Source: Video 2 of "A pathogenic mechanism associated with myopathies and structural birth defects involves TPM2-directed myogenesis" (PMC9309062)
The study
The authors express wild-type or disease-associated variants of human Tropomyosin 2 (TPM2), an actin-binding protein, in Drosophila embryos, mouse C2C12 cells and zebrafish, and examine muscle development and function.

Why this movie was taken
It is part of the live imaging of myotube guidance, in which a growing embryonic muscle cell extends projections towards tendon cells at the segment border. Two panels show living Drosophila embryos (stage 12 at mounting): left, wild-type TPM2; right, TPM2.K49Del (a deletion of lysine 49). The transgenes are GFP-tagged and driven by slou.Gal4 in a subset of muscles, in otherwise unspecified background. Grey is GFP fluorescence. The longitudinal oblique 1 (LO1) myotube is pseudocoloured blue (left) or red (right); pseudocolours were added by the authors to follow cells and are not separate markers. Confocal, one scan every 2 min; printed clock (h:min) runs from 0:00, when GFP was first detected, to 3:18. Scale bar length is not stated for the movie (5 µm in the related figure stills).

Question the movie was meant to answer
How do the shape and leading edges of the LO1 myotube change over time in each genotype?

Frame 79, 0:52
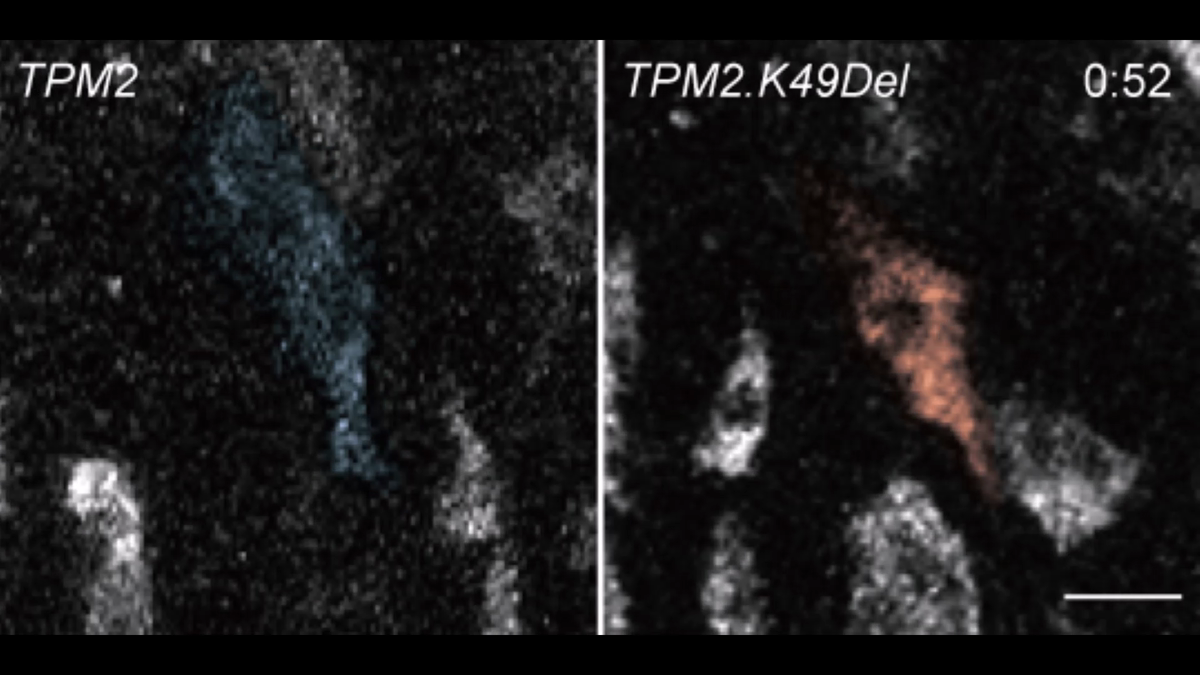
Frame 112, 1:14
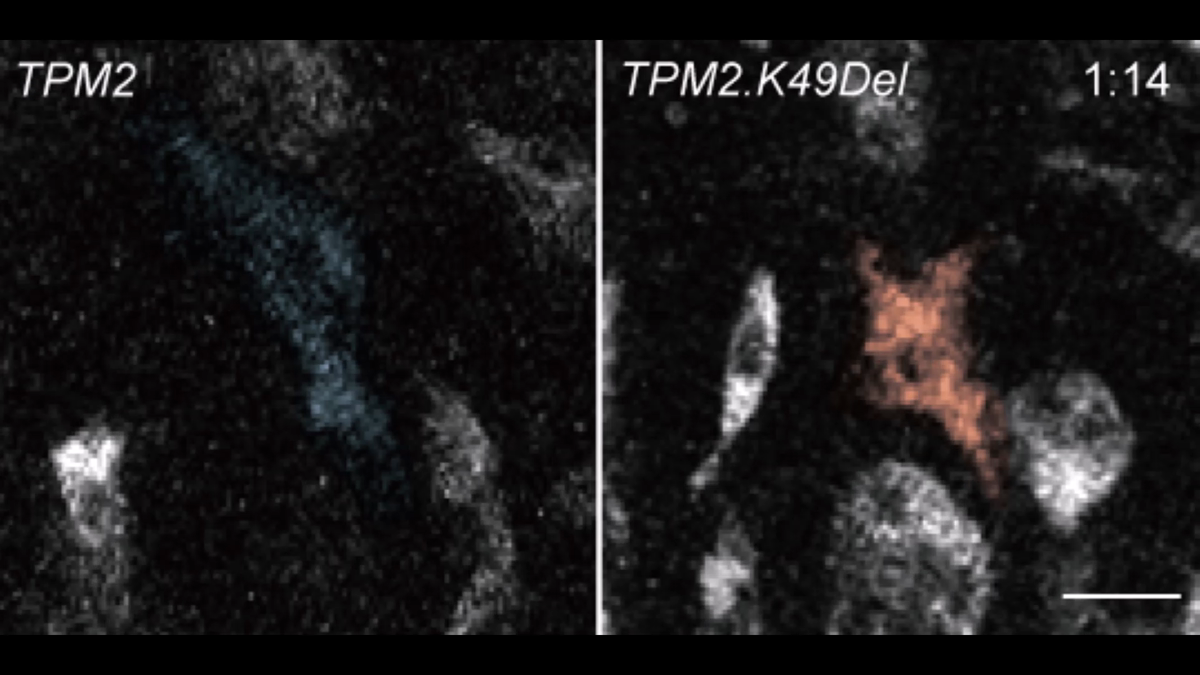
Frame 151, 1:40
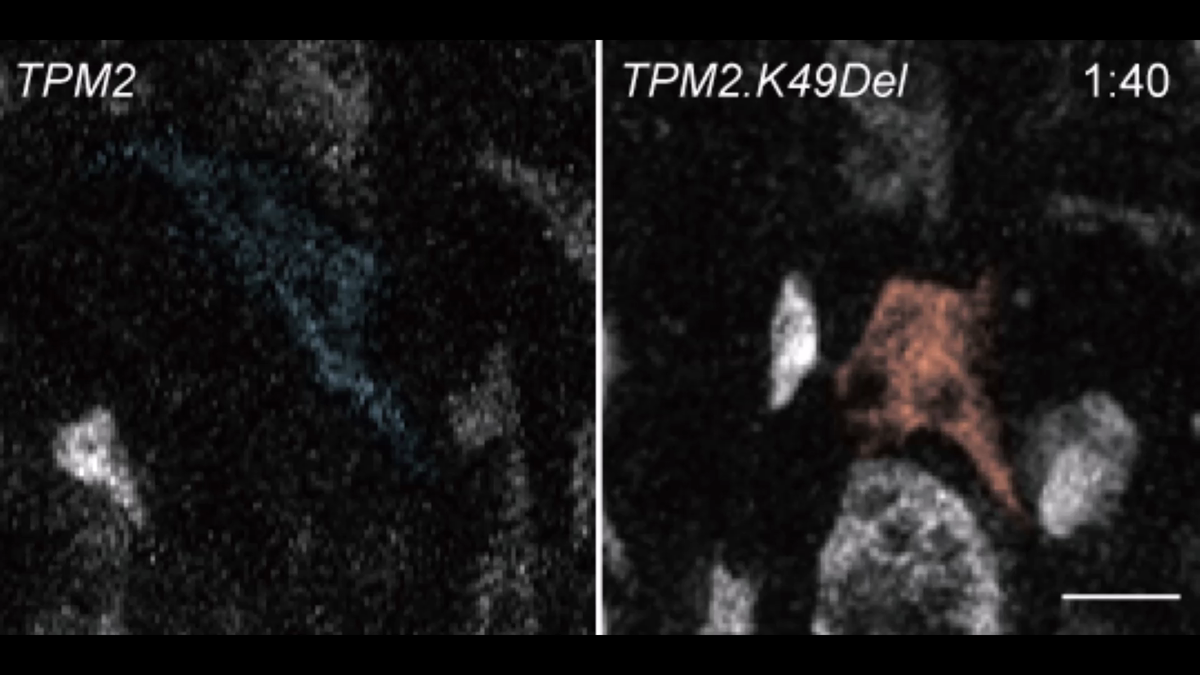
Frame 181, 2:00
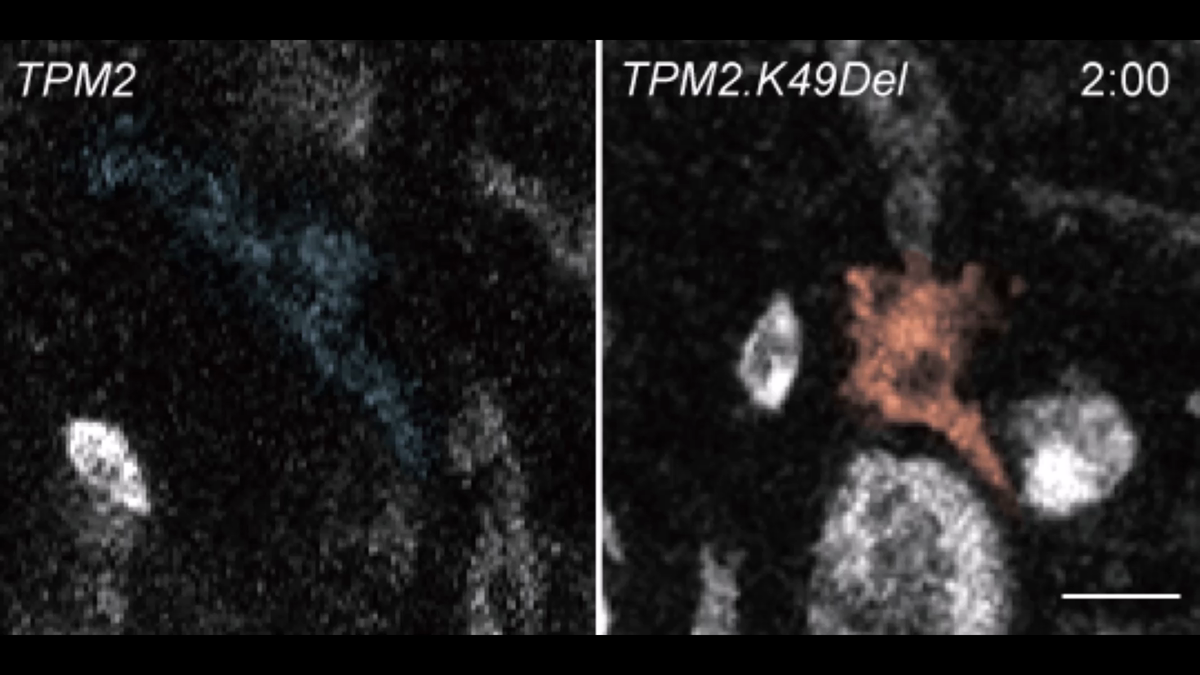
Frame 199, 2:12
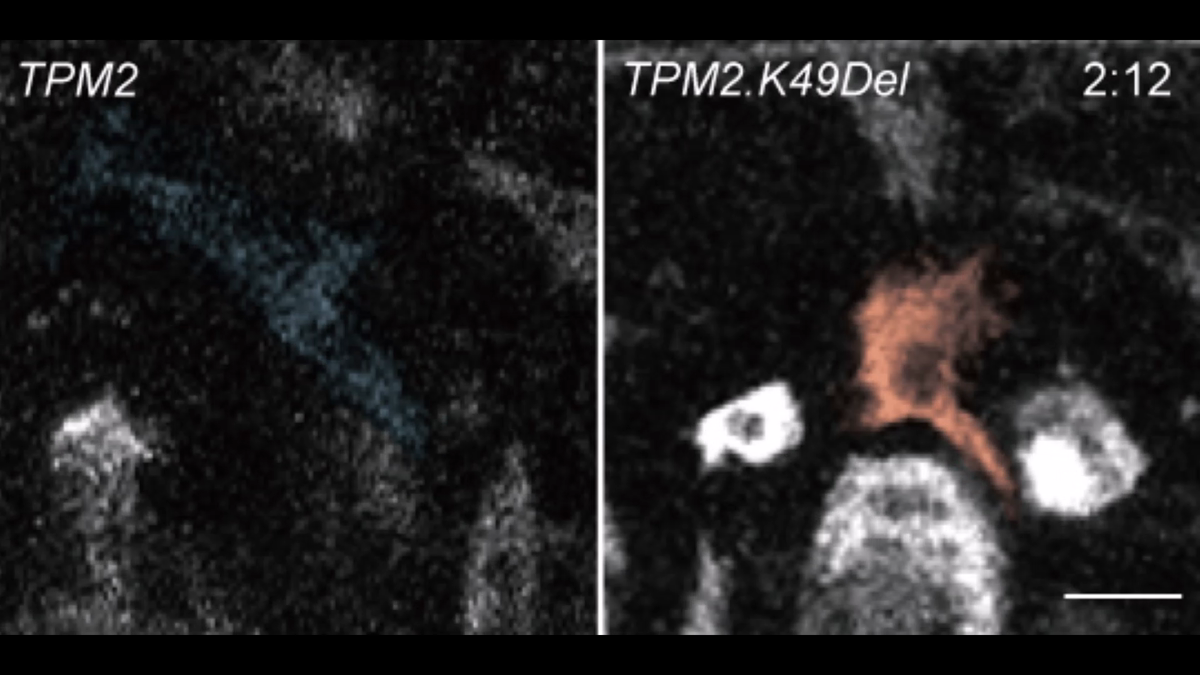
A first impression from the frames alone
The K49Del LO1 fork may form around a neighbouring labelled muscle cell. Seen: a dim labelled cell becomes apparent ahead of the LO1 upper process at about 0:38-0:56, the period when that process dims and withdraws. LO1 then splits into two horns, with the dim cell above the cleft. The dim cell extends a tapered process down almost to the middle of the LO1 upper edge at about 1:58-2:04, then draws back while LO1 regains a deep fork around its tip. The horn that shoots out at about 2:36 passes beside that tip. Established: contact between migrating cells can cause local collapse and redirection. Inference: the two horns could be one front divided by an obstacle or by repulsion, so K49Del might impair the response to a neighbour instead of generating extra fronts on its own. The notes did not consider this cell. Contact is not proven because the dim cell may lie at another depth.

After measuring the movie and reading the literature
Forked muscle cell: neighbour cell not shown responsible
In one mutant fly embryo a labelled neighbour reaches down to a forked muscle cell, but the first fork appeared while the two were well apart, and one normal cell and one other mutant cell also forked, so the neighbour is not shown to cause the fork.

First, what cannot be tested: there is no z-stack, membrane marker, ablation or LO1-only expression, so contact and cause stay open. The evidence is two K49Del and two wild-type-TPM2 LO1 cells, one of each per movie.

LO1 should become an oblique muscle with two ends. In this K49Del embryo it forks, and the first reader asked whether a dim labelled cell above it splits its front. That cell is real, probably DT1, which ends near the same junction as LO1 in fixed embryos (identity inferred). Its process comes down to LO1: the median gap falls from 65 to 6.5 px at 1:44-2:10, then rises to 75.5 px. Labelled signal lies above the notch in 53 of 53 notched scans.

The order of events does not suit a simple collision. LO1 was still advancing at 0:26-0:38 beside a neighbour that was already detectable, and it withdrew at 0:38-1:00. The first clear horns came at 1:06-1:10 with the tip over 80 px away at 1:08-1:10. During the meeting the notch was shallowest (median 12 px, against 19 and 36.5) and LO1's middle rose towards the tip.

That last point has limits. Within the later periods, depth and tip position are not significantly related. In the wild-type cell of Video 1 the notch is no shallower near the tip (41.5 against 38 px). Stepwise movements are not coupled. I therefore do not claim attraction.

Other cells weaken the proposal. One of two wild-type cells (Video 1) is clearly two-pronged, with a process within 20 px in 16 of 64 scans, yet its anterior arm extends. The other (Video 2) lies against a similar dim cell for about an hour and elongates. In the second K49Del cell (Video 1), signal above the notch is 6 grey levels against 65 by the same measurement here. But 7 of its 30 notched scans exceed 10, and faint strands are visible, so a dim neighbour remains possible. The wild-type fork with a process at its notch could also mean that the neighbour shapes LO1 in both genotypes.

The paper reports the fork as a third leading edge and, in the passages and figures opened (Figures 2, 3, 5 and the supplement), mentions no neighbour. Contact-steered myotubes are known in the fly testis.

I conclude that the spatial association is real in one cell, its timing was partly misread, and the proposed cause is not supported, though not excluded. What is left as new is a process meeting LO1 in two cells, one of them wild-type. Scoring prongs and DT1 distance in z-stacks of many segments would test it.

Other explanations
1. Obstacle or contact repulsion by the neighbour (as proposed): about 15%. For: neighbour above the notch in 53 of 53 scans in the one Video 2 K49Del cell; WT Video 1 also has a process at its fork. Against: LO1 was still advancing beside a detectable neighbour; the first notch formed at over 80 px; the notch was shallowest during the close meeting. A long-range or sub-detection filopodial signal is not excluded. A K49Del-specific fault in responding to the neighbour has no support: 1 of 2 WT cells also has a clear two-pronged shape.

2. Transient adhesion to the neighbour (1:44-2:10) leaving horns either side: about 15%. For: LO1's centre rises to the tip and recedes after it leaves. Against: no coupled movement; the fork existed earlier; no shallowing in WT.

3. Overlap at different depths, with rising GFP or focus mimicking approach: about 10% as the whole story. For: no z data, general brightening. Against: the process changes shape and moves out again.

4. Display artefact: under 3%. Three copies per scan throughout; shapes persist over many scans.

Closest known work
Nearest: PMC9309062 (source, opened). Same fork, reported as an ectopic third leading edge. Left as new: only the description of the neighbour's process meeting LO1, and a similar prong in one WT cell.
- PMC7862658 (opened at passages): Drosophila testis myotubes steered by contact-dependent asymmetry. Same idea; different tissue and stage, collective migration, no fork and no tropomyosin variant.
- PMC11417883 (opened at passages): myotube guidance review; Slit/Robo cues, Tropomyosin and leading-edge actin. No DT1-LO1 contact in the passages read.
- PMC6127725 (opened at passages): filopodia at LT myotube tips; adjacent muscles treated as an imaging complication.
- PMC8762229 (opened at passages): LanB1 loss gives misoriented VL1 projections; different gene and muscle.
- PMC3293800, PMC1270011: not opened, abstracts only.

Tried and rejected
- Depth 'shallowest when touching' as a general rule: holds in the K49Del cell's period medians, but not within the later periods or in WT Video 1.
- Gap against notch depth (rho 0.72): not used, because the gap partly contains the depth.
- Lagged step correlation: no coupling.
- My earlier 3.6-grey-level figure for K49Del Video 1 used a zone over the whole cell; replaced by a zone over the notch with Video 2 as positive control (6 against 65).
- The early K49Del Video 1 fork (about 0:38): mostly too shallow to pass 15 px; seen by eye only.
- Main-movie WT segmentation broke up; that statement rests on images.
- Proven contact: rejected, no depth data.
- Video 3 E122K cell: several changing prongs, with a bright cell passing just above at about 1:20-1:30 and prongs persisting after it leaves; drawn outline, not measured.

